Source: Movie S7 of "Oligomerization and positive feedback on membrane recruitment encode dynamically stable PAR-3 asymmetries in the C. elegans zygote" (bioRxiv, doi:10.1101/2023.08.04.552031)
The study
The authors use near-TIRF imaging of the cell surface, single-molecule tracking, RNAi and modelling to study how the polarity protein PAR-3, which forms oligomers on the membrane, is distributed in the one-cell embryo.

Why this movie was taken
To compare PAR-3 after depletion of other polarity proteins in embryos from par-1/par-1 mothers, which lack the posterior kinase PAR-1, an inhibitor of PAR-3. Four embryos side by side, labelled left to right: Control, cdc-42(RNAi), par-6(RNAi), par-6(RNAi);mrck-1(RNAi). MRCK-1 is a kinase that activates myosin II; it is co-depleted to remove cortical flow as a factor. Greyscale signal is endogenously tagged PAR-3::GFP; bright speckles are PAR-3 oligomers. Anterior appears to be left (not stated for the movie). Time is from the onset of maintenance phase (mitosis). The printed clock runs 0 to 79 sec over 80 frames, but the methods give 3 s intervals and the legend 90:1 compression, so it may count frames (about 240 s in total). No scale bar.

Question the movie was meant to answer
Without PAR-1, how do the amount, brightness and position of PAR-3 speckles behave over time in each depletion compared with control?

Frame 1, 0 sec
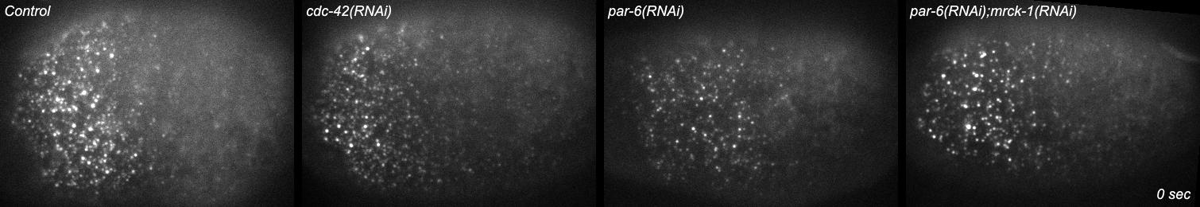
The one-cell worm embryo is holding its head-to-tail polarity as it enters mitosis. PAR-3 binds the inner face of the plasma membrane and joins into oligomers, and each bright speckle is a cluster of PAR-3::GFP. In wild-type zygotes, actomyosin flow during the earlier establishment phase carries these clusters anteriorly. There PAR-3 works with PAR-6, the kinase PKC-3 and CDC-42, while posterior PAR-1 phosphorylates PAR-3 and opposes its oligomerization. Here all the mothers lack PAR-1, so the movie asks whether PAR-3 can stay asymmetric without that inhibitor, and whether it then needs CDC-42 or PAR-6. Co-depleting MRCK-1 reduces myosin-driven flow, which could otherwise move the clusters.

All four embryos begin polarized: speckles crowd the anterior membrane (left) and thin out near mid-cell, leaving mostly diffuse haze behind, part of which is probably cytoplasmic PAR-3 and autofluorescence. The asymmetry was therefore set up without PAR-1, most likely by flow. Control clusters vary widely in brightness, as the close-up shows, suggesting a range of oligomer sizes. Clusters look smaller in cdc-42(RNAi), and sparser and dimmer in par-6(RNAi), but bright again in the double depletion, so embryo-to-embryo variation or flow may contribute. What matters next is whether each cap persists.

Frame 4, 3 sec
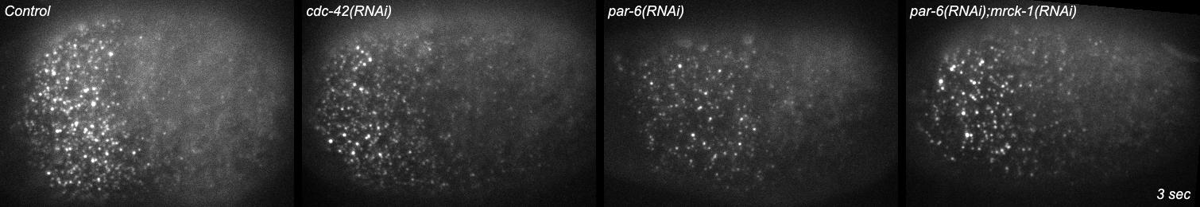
PAR-3 caps hold in all four embryos over this short interval (probably about 9 s), while the clusters within them behave differently according to brightness. In the control, the brightest clusters can be followed throughout and barely shift relative to one another, so there is little sign of strong cortical flow sweeping this part of the cap. Many faint speckles between them cannot be matched from one time point to the next, and one mid-sized cluster dims. This fits size-dependent binding: a large oligomer probably grips the membrane through many PAR-3 subunits and rarely detaches, whereas small ones let go, gain or lose subunits, or diffuse too fast to follow at this sampling. Small focus changes could also make faint speckles flicker.

The clusters of each embryo also slide together across the head-to-tail axis. The control's creep slowly, while those of all three depleted embryos move the opposite way and several times faster, about 1% of the embryo's length per time point in cdc-42(RNAi). Whole embryos settling or rolling would probably do this more readily than any PAR-dependent flow. It is too early to say whether CDC-42 or PAR-6 loss weakens maintenance.

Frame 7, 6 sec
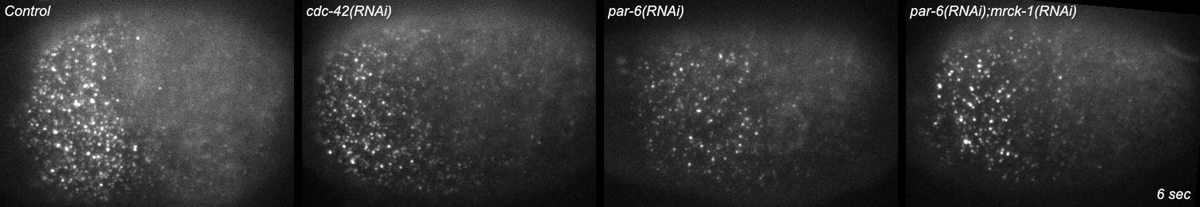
PAR-3 keeps its anterior caps in all four embryos, so losing PAR-1 together with CDC-42 or PAR-6 has not visibly collapsed the asymmetry yet. Inside the control cap, membership is being renewed while a few large clusters endure. The brightest mid-cap cluster and a pair beside it stay traceable, although one member of the pair dims. Several smaller clusters nearby become a compact, brighter group, either by crowding together, fusing or recruiting PAR-3; the movie cannot separate these. Most faint speckles still cannot be matched.

The traceable control clusters shift slightly and mostly across the head-to-tail axis, not toward the anterior. That probably reflects local cortical movement or a small turn of the embryo, and it gives no sign that strong anterior flow is rebuilding the cap at this moment.

The double depletion still holds bright, persistent clusters, as expected if large oligomers can stay bound without PAR-6. Differences in cluster brightness between conditions have not clearly grown.

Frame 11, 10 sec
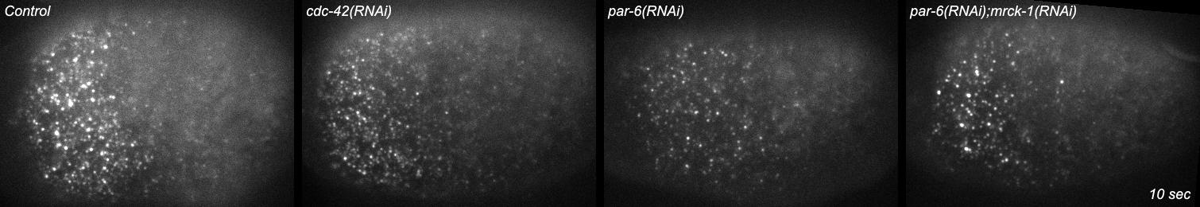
In the control, PAR-3 keeps its cap through long-lived large oligomers, perhaps with slight help from cortical flow. A bright pair, the large cluster beside it and the compact group anterior to them all remain traceable, and the group tightens without visibly dispersing. A mid-sized cluster nearby vanishes within one time step, so brightness favours persistence without guaranteeing it. Several clusters near the posterior rim creep slightly anteriorly, while the pair and its large neighbour show little net movement. Weak, uneven anterior flow may be present, too small to have visibly moved the cap edge.

In the double depletion, an isolated cluster behind the main cap brightens and drifts only sideways. The cap's own clusters slide the same way somewhat faster and edge slightly anteriorly. A large oligomer can therefore stay on the membrane out there for several time points without PAR-1 and with PAR-6 depleted, and it is not being drawn into the cap. The surface is not still, so any flow there is probably reduced rather than absent, unless the whole embryo is moving. The brightest clusters fade by roughly a tenth in cdc-42(RNAi) and par-6(RNAi), and both remain polarized.

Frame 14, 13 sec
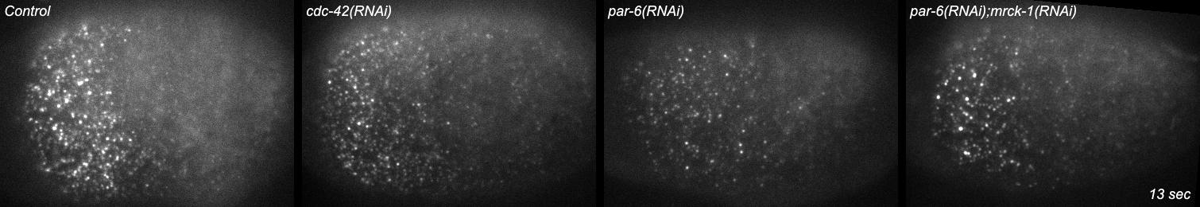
PAR-3 keeps its anterior caps in all four embryos, but this interval shows that even bright clusters can shrink quickly. In the double depletion, the isolated cluster behind the cap falls to less than half its brightness over about three time points and remains as a faint spot that edges slightly posteriorly, while several bright cap clusters stay bright and drift slowly sideways. It probably shed subunits rather than detaching whole, and a focus change should have dimmed its neighbours too. Loss of large oligomers outside the cap therefore does not require PAR-1.

In the control, the bright pair, its large neighbour and clusters near the posterior rim drift together, mainly across the head-to-tail axis with a small anterior component. Such shared motion suggests the cortex or whole embryo moving, rather than strong cap-directed flow. The compact group briefly merges, then loosens into separate clusters, so its earlier tightening was probably crowding rather than lasting fusion.

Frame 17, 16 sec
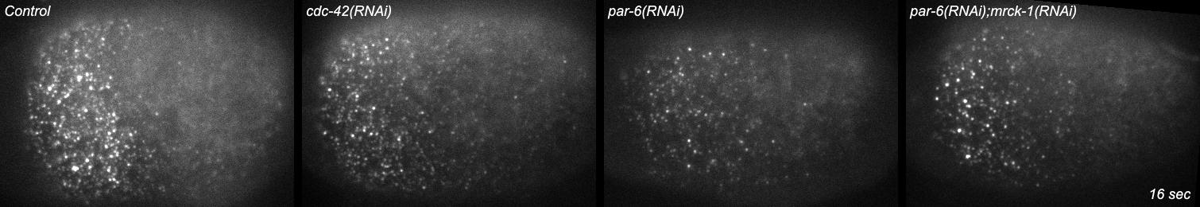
In the control, large PAR-3 oligomers both grow and decay inside a cap that keeps its extent. One mid-sized cluster in the cap brightens and enlarges at each time point, becoming a lobed cluster that is now among the brightest. Close neighbours seem to be absorbed into it, so it probably grew by gathering them, though PAR-3 binding from the cytoplasm could contribute. Meanwhile a bright cluster anterior to it dims sharply in the last step and stays visible as a faint spot, as if it shed subunits rather than detached whole. Opposite changes at the same moment argue against focus as the main cause.

Other traceable control clusters still drift across the head-to-tail axis, and several near the posterior rim now edge slightly posteriorly. This weakens the suggestion of anterior flow.

In the double depletion, several bright cap clusters stay bright and nearly still. The cdc-42(RNAi) and par-6(RNAi) caps also remain polarized.

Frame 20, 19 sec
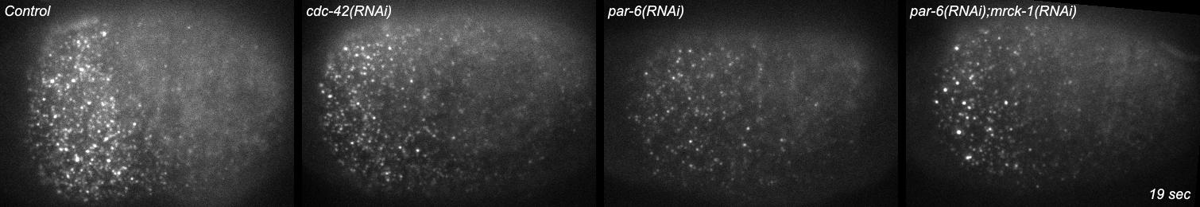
In the control, large PAR-3 clusters keep loosening and regrouping while the cap holds its extent. The lobed cluster opens into several smaller bright parts that stay close together and change shape at each time point. Two clusters near the posterior rim merge into one bright spot, then spread into a short chain. So, correcting my last note, the lobed cluster was probably several oligomers crowded together, perhaps loosely linked, rather than one that had absorbed its neighbours. Traceable control clusters all drift the same way across the head-to-tail axis with little change in spacing, and a bright one at the posterior rim also creeps slightly posteriorly, so no anterior sweep explains why the cap persists.

In par-6(RNAi), oligomers are disassembling. The brightest clusters have lost about a third of their starting brightness, with a sharp drop early in this interval, while the diffuse haze around them is unchanged, which argues against bleaching as the main cause. Clusters near the rim of that cap also begin to creep posteriorly. In the double depletion, several bright cap clusters barely move and keep their brightness, so large oligomers can persist there for now. The cdc-42(RNAi) embryo remains polarized.

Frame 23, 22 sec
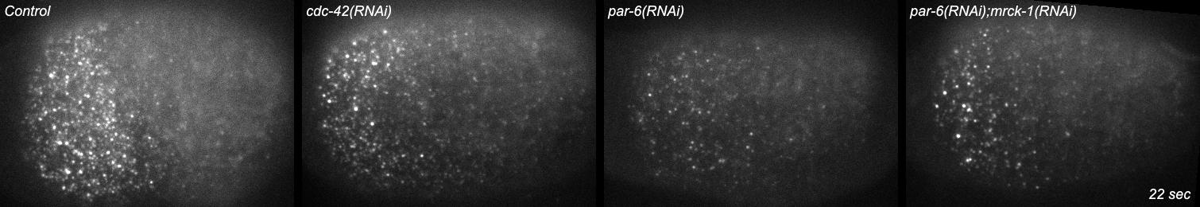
Individual PAR-3 oligomers keep growing, shrinking and rearranging, and in par-6(RNAi) they are now also being carried posteriorly. Clusters across that cap creep toward the posterior, those near its rim roughly twice as fast as those at the anterior. The cell outline does not move with them, so cortical flow in the wrong direction is the likely cause, stretching the cap while its clusters dim.

In the double depletion, a bright cluster on one flank of the cap dims sharply at the start of the interval, and another dims near its end, while a mid-cap cluster gains brightness. Opposite changes within one cap argue against focus, so PAR-3 clusters probably still gain and lose subunits with PAR-1 absent and PAR-6 depleted. These clusters drift slowly sideways with almost no posterior movement in the main cap.

In the control, the lobed cluster resolves into two main spots that remain neighbours, supporting the view that it was several crowded oligomers. The bright pair persists, and traceable clusters all drift together across the head-to-tail axis with almost no anterior movement, so no strong flow visibly sustains the cap. Clusters brighten somewhat in cdc-42(RNAi).

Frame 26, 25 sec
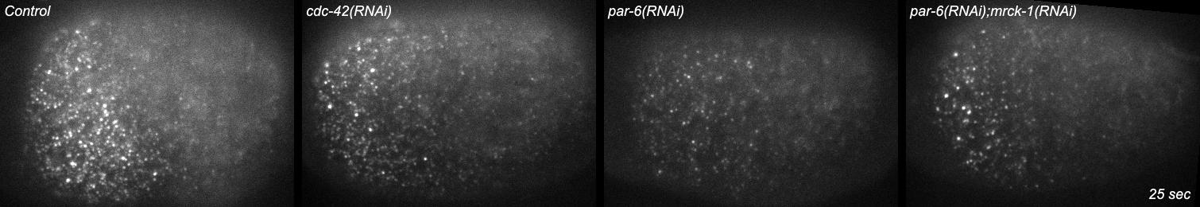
The control cortex turns further across the head-to-tail axis, carrying its PAR-3 clusters with it, fastest at the end of the interval. The large cluster on one flank and the loosened group beside it move together with a small posterior component. The cap's posterior rim now looks oblique, reaching farther back on one flank. The few clusters visible behind the cap move the same way as the cap. In the chiral flow described in other zygotes the two halves counter-rotate (PMC4269833), so rolling of the whole surface or embryo fits better here. It provides no anterior transport. The long-lived bright pair follows the drift but dims abruptly in the last step, while the large flank cluster stays bright, so even persistent oligomers probably shed subunits.

In the double depletion, one cap cluster brightens within a single step and stays bright, another loses about half its brightness, and several move little. Cluster remodelling therefore continues where the cortex is nearly still. In par-6(RNAi), clusters keep dimming and creep posteriorly, fastest near the rim. The cdc-42(RNAi) cap remains polarized and turns the opposite way to the control.

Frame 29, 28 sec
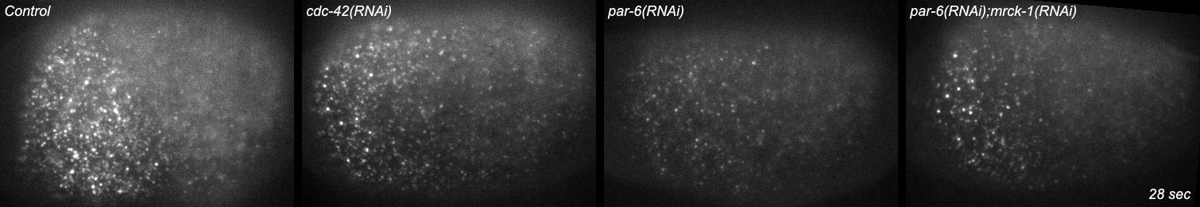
The control cortex keeps turning across the head-to-tail axis and carries its PAR-3 clusters with it. Traceable clusters all shift toward the same flank at each time point. Those nearer that flank edge slightly anteriorly and those on the opposite flank slightly posteriorly, so the motion looks like rotation of the surface, with no net anterior sweep. Large oligomers ride along intact, but a bright member of the group at the posterior rim fades in the first step, while a neighbour brightens steadily into a lobed cluster.

In the double depletion, a long-lived cap cluster keeps shrinking step by step and is now a faint spot almost where it stood, while a large one at the anterior edge stays bright. Long-lived oligomers can therefore dwindle in place, without being transported away.

Flow and disassembly now combine in par-6(RNAi): its clusters move posteriorly at every step, those near the rim about twice as fast, and the brightest have only about half their starting brightness. In cdc-42(RNAi), fine speckles behind mid-cell are becoming more numerous while the brightest clusters stay anterior, with little movement along the axis, so the first posterior PAR-3 there is probably not carried from the cap.

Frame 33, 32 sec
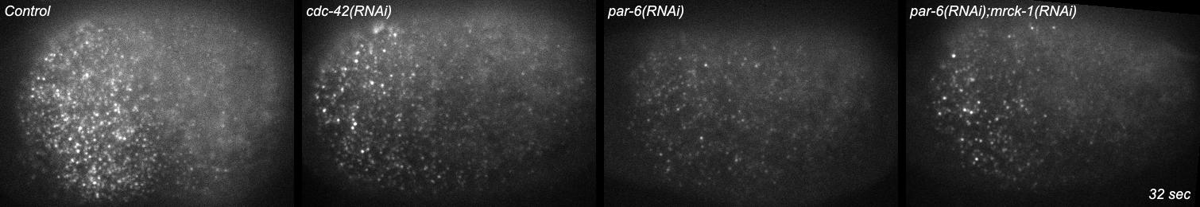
In the control, PAR-3 clusters are becoming smaller and dimmer while the cap keeps its extent. The lobed cluster near the posterior rim stretches, opens into several parts and ends as modest spots. Another large cluster on the same flank stays compact until the last steps, then breaks up and dims, and a lobed one nearer mid-cap dims too but stays recognizable. Oligomers are probably losing subunits faster than they gain them. In other zygotes, the mitotic kinase PLK-1 disperses PAR-3 clusters as the embryo enters maintenance phase (PMC7859328), but a small focus change could contribute because many dim together at the end. The shared drift across the head-to-tail axis continues unevenly, with no clear anterior sweep.

In the double depletion, three bright cap clusters persist while others fade, so loss is selective, and the cap begins a slow posterior creep. The par-6(RNAi) clusters are carried posteriorly faster and remain dim, though they are still more numerous anteriorly. In cdc-42(RNAi) a hazy bright patch emerges on one anterior flank, possibly a membrane fold or a local accumulation, and its anterior bias remains clear.

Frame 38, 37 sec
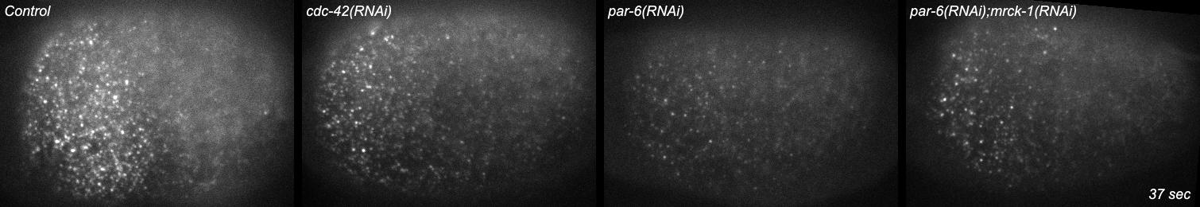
The brightest PAR-3 oligomers are now dwindling in the depleted embryos, while the control keeps large clusters. In the double depletion, the long-lived bright cluster on one anterior flank weakens over several time steps, and most others that stood out have dimmed, leaving modest spots in a cap that creeps slowly posteriorly. In cdc-42(RNAi) the brightest clusters also shrink and the hazy flank patch fades, so it was transient. Loss of subunits would explain this dimming, though focus could add to it. In par-6(RNAi), dim clusters are being carried posteriorly by about 2-3% of the embryo's length in this interval alone. This is opposite to the flow that builds a cap, and it spreads the remaining anterior bias toward the posterior.

The control does not continue the general dimming I described last time: a bright cluster near the posterior rim and several on the flank stay bright and traceable. Elsewhere, clusters line up into short hooks and chains that rearrange between time points, with small gaps opening beside them. Local cortical contraction or small membrane folds probably align them. Drift across the head-to-tail axis has slowed a little, again without an anterior sweep.

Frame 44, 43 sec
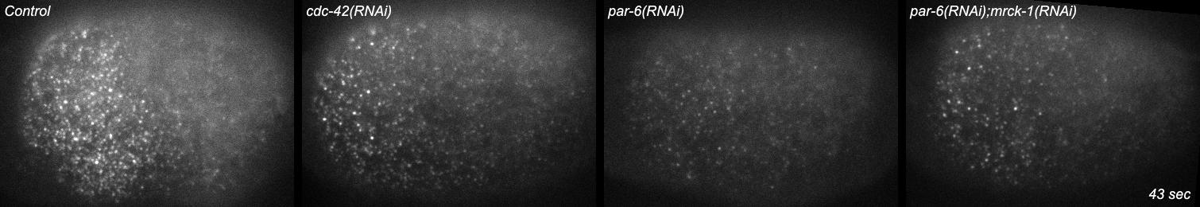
Cortical flow in the wrong direction is near its strongest in par-6(RNAi). Clusters there move posteriorly at about 1.5-2 px-scale steps that add up to roughly 4% of the embryo's length, at similar speed throughout the cell, while they keep dimming. Faint speckles now dot much of the surface and the anterior bias is shallow. The double depletion's cap creeps the same way more slowly. Its clusters dim midway, but several along the anterior cap are brighter again by the end, including the large flank cluster, so its decline is not perfectly steady; regrowth or focus could explain the recovery.

PAR-3 oligomers in the control become somewhat smaller and more uniform in the last steps, while the cap keeps roughly its extent. One bright cluster toward the rear of the cap holds for about five time points as it drifts sideways, then fades abruptly. This fits oligomers breaking up or shedding subunits without being transported away. The hooks and chains form only briefly, and the shared sideways drift continues, more slowly, with no anterior sweep. The cdc-42(RNAi) embryo keeps bright anterior clusters with finer ones trailing behind.

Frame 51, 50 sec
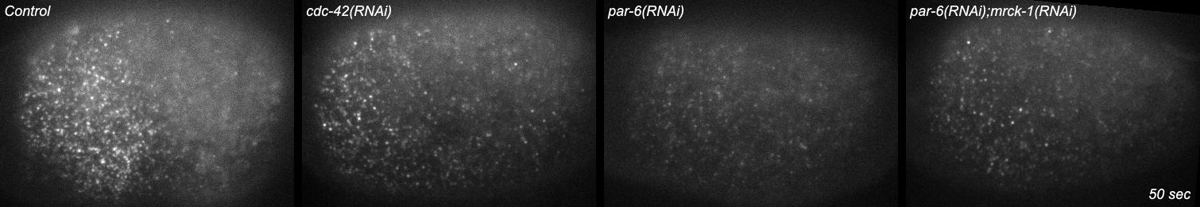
Control PAR-3 now rides a small, shared anterior movement while its clusters keep shrinking. One large oligomer toward the anterior stays bright throughout, and it and several neighbours creep anteriorly, clusters near the rim somewhat faster, while the whole cap still drifts sideways. This is the most consistent anterior drift so far, probably weak maintenance-phase cortical flow, though embryo movement could contribute. It would help hold the cap forward, but the rim barely moves. A bright flank cluster holds for several time points, then fades nearly in place, so loss of subunits continues alongside transport.

The par-6(RNAi) embryo does the opposite: its faint clusters are still carried posteriorly. Its speckles are now sparse and dim, but remain more numerous in the anterior and middle than in the posterior, so the asymmetry is weak rather than gone. The double depletion creeps posteriorly more slowly and dims again, weakening the recovery I described last time, yet keeps a few bright clusters and a clear anterior bias. In cdc-42(RNAi), an isolated bright cluster well behind the cap persists through about the last six time points, drifting only sideways. Without PAR-1, a large oligomer can therefore persist there at least briefly.

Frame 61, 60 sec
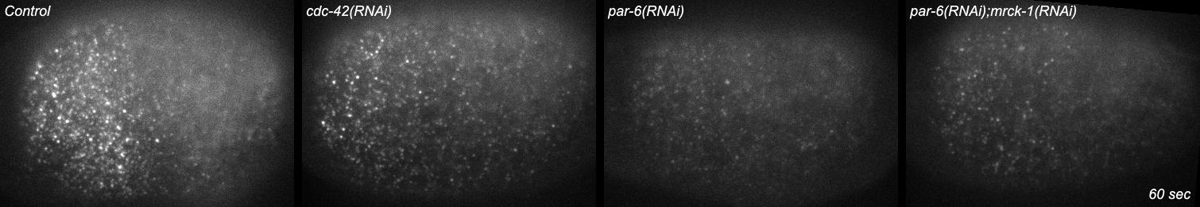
PAR-3 keeps an anterior cap in the control, with cluster brightness roughly level through most of the interval. A large lobed cluster near the anterior opens early on into two spots, and a group at that site stays bright and almost in place to the end. Clusters look more distinct at the last time point, but many brighten together in one step, so focus is a likelier reason than regrowth. A weak anterior drift continues, clearest near the rim, alongside the sideways drift. The rim stays near mid-cell.

In cdc-42(RNAi), bright clusters remain anterior, but fine speckles cover much of the posterior, a shallower gradient; the isolated posterior cluster is gone. Those speckles show almost no movement along the axis, so flow is probably not delivering them. The double depletion ends with fewer and dimmer clusters, still strongly concentrated anteriorly, although the cap keeps creeping posteriorly. In par-6(RNAi), posterior-directed movement slows in the anterior but continues farther back, and the speckles remain faint and widespread with a slight anterior bias, so asymmetry there is weak rather than certainly lost.

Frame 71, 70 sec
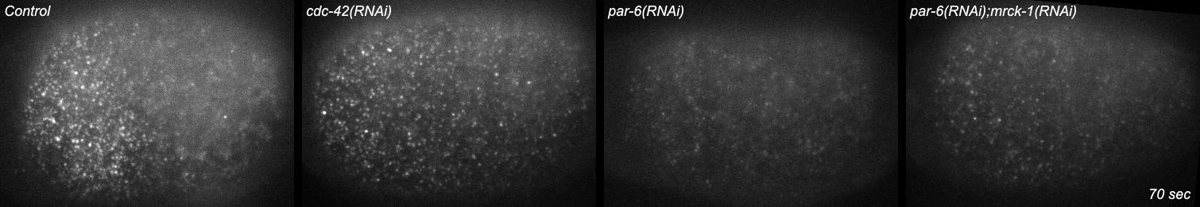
PAR-3 asymmetry is now giving way in cdc-42(RNAi) while the control still holds it. In cdc-42(RNAi), the brightest anterior oligomers become fewer and discrete clusters grow more numerous behind mid-cell, until speckles reach nearly to the posterior pole with a modest anterior bias. Clusters there hardly move along the axis and no stream leaves the cap, so they probably assemble locally from PAR-3 binding out of the cytoplasm. The control posterior keeps only scattered faint speckles, even without PAR-1, suggesting that CDC-42 supports a second means of keeping PAR-3 anterior.

The control cap shows its clearest anterior drift so far, about 3% of the embryo's length over the interval and faster near the rim, while the sideways drift nearly stops. Weak flow therefore adds to whatever retains PAR-3 anteriorly. One bright group at the anterior stays compact for several time points before stretching out nearly in place, probably crowded oligomers loosening.

PAR-3 speckles have dimmed greatly in both par-6 depletions. In par-6(RNAi) the posterior-directed flow has stopped and the faint speckles are nearly evenly spread. The double depletion is similarly dim but keeps a clear anterior bias as its cap creeps posteriorly.

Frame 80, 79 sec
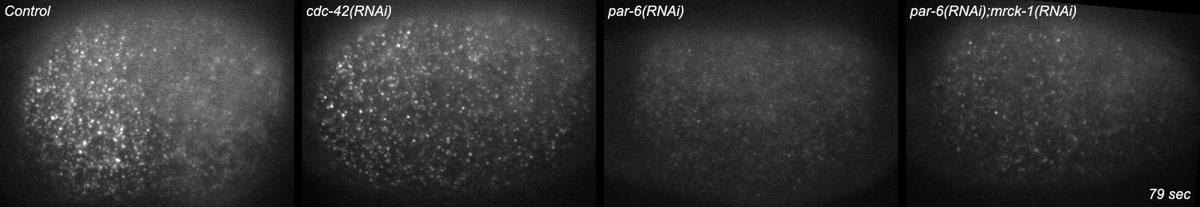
PAR-3 ends the movie with its cap intact in the control but with its asymmetry weakened in all three depletions. About nine-tenths of the control's distinct clusters still lie in its anterior half, so PAR-1 is not needed to hold the cap over this period.

Within the control cap, one elongated cluster tightens into a compact bright spot and persists almost in place. Another brightens, then loosens, while a third creeps slightly posteriorly. The anterior drift has ended, yet the cap stays, so selective growth or retention of anterior PAR-3 probably helps.

In cdc-42(RNAi), abundant speckles cover nearly the whole surface, with about a third of the clusters now behind mid-cell, though the brightest remain anterior. This supports a CDC-42-dependent contribution. In par-6(RNAi), speckles are faint and almost even. The double depletion keeps a few brighter clusters, one of which creeps posteriorly over the last time points; its speckles now reach mid-cell but few lie in the posterior, so its anterior bias is weakened, not lost. Reducing myosin activity thus did not keep the oligomers large or the cap sharp. With one embryo per condition, differences in PAR-3 amount remain less certain than differences in position.

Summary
PAR-3 binds the membrane and forms oligomers, probably exchanging subunits with the cytoplasm. All four embryos start polarized without PAR-1 (clock 0), most likely because earlier flow carried PAR-3 forward. In the control, the cap keeps its rim near mid-cell to clock 79 (probably about 240 s), although individual clusters brighten, fade, crowd together and loosen, and the brightest become about a quarter dimmer. Control clusters mostly drift across the head-to-tail axis until about clock 60, with weak anterior movement around clock 43-70, strongest at 60-70. Such weak, intermittent transport probably does not explain the cap alone, so selective growth or retention of anterior oligomers is likely.

The depleted embryos lose asymmetry gradually. In cdc-42(RNAi), posterior speckles increase from about clock 28 and cover nearly the whole surface by 79, with little movement along the axis. In par-6(RNAi), clusters dim steadily from the start to about a fifth of their brightness, while cortical flow carries them posteriorly from about clock 16 to 60, some by 15% of the embryo's length. The double depletion dims later, to about a third, and its cap creeps posteriorly more slowly from about clock 28, ending sparse but still anteriorly biased.

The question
Without PAR-1, control PAR-3 stays anterior, with about the same number of clusters, somewhat dimmer by the end. In cdc-42(RNAi), speckles become more numerous and spread: clusters behind mid-cell rise from about 5% to a third, with the brightest still anterior. In par-6(RNAi), detectable clusters fall to about a quarter and end nearly even. The double depletion loses about two-thirds of them and keeps a weakened anterior bias. Reducing myosin activity slowed the posterior movement but did not prevent dimming, so aberrant flow spreads PAR-3 in par-6(RNAi) but is unlikely to cause the oligomer loss. Elsewhere, zygotes with inhibited PKC-3 also polarize PAR-3 and then lose much of it during maintenance (PMC5563072).

The movie answers position clearly for these embryos (compare clocks 0, 43 and 79). Amount is less certain, with one embryo per condition, but the diffuse haze falls far less than the clusters, and the control dims much less, so bleaching alone does not explain the dimming. It does not show how PAR-6 or CDC-42 acts.

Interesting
1. Losing CDC-42 leaves many PAR-3 speckles, whereas losing PAR-6 leaves few. PAR-6, probably with PKC-3, might support PAR-3 binding or oligomer growth without CDC-42, perhaps against the PLK-1 activity that disperses PAR-3 clusters in mitosis (PMC7859328). Moderately sure of the difference, unsure of the cause. Test: measure PAR-3 binding and detachment by single-molecule tracking in each depletion and in cdc-42;par-6 double depletion, with matched illumination.

2. In par-6(RNAi) the cap is stretched posteriorly by flow, whereas posterior clusters in cdc-42(RNAi) appear without a visible stream from the cap and probably assemble locally from cytoplasmic PAR-3. The companion movie of par-1/+ mothers shows the same posterior movement in par-6(RNAi). Fairly sure of the movement, moderately sure of local assembly. Test: photoconvert anterior PAR-3 in each and ask whether posterior clusters contain it, imaging myosin too.

3. The control and cdc-42(RNAi) surfaces drift sideways in opposite directions, and the few posterior clusters move with the cap. Chiral flow in other zygotes makes the two halves counter-rotate (PMC4269833), so rolling of the embryo is more likely. Sure of the drift, unsure of the cause, since images may have been flipped. Test: track myosin or actin together with an eggshell or deeper cell landmark.

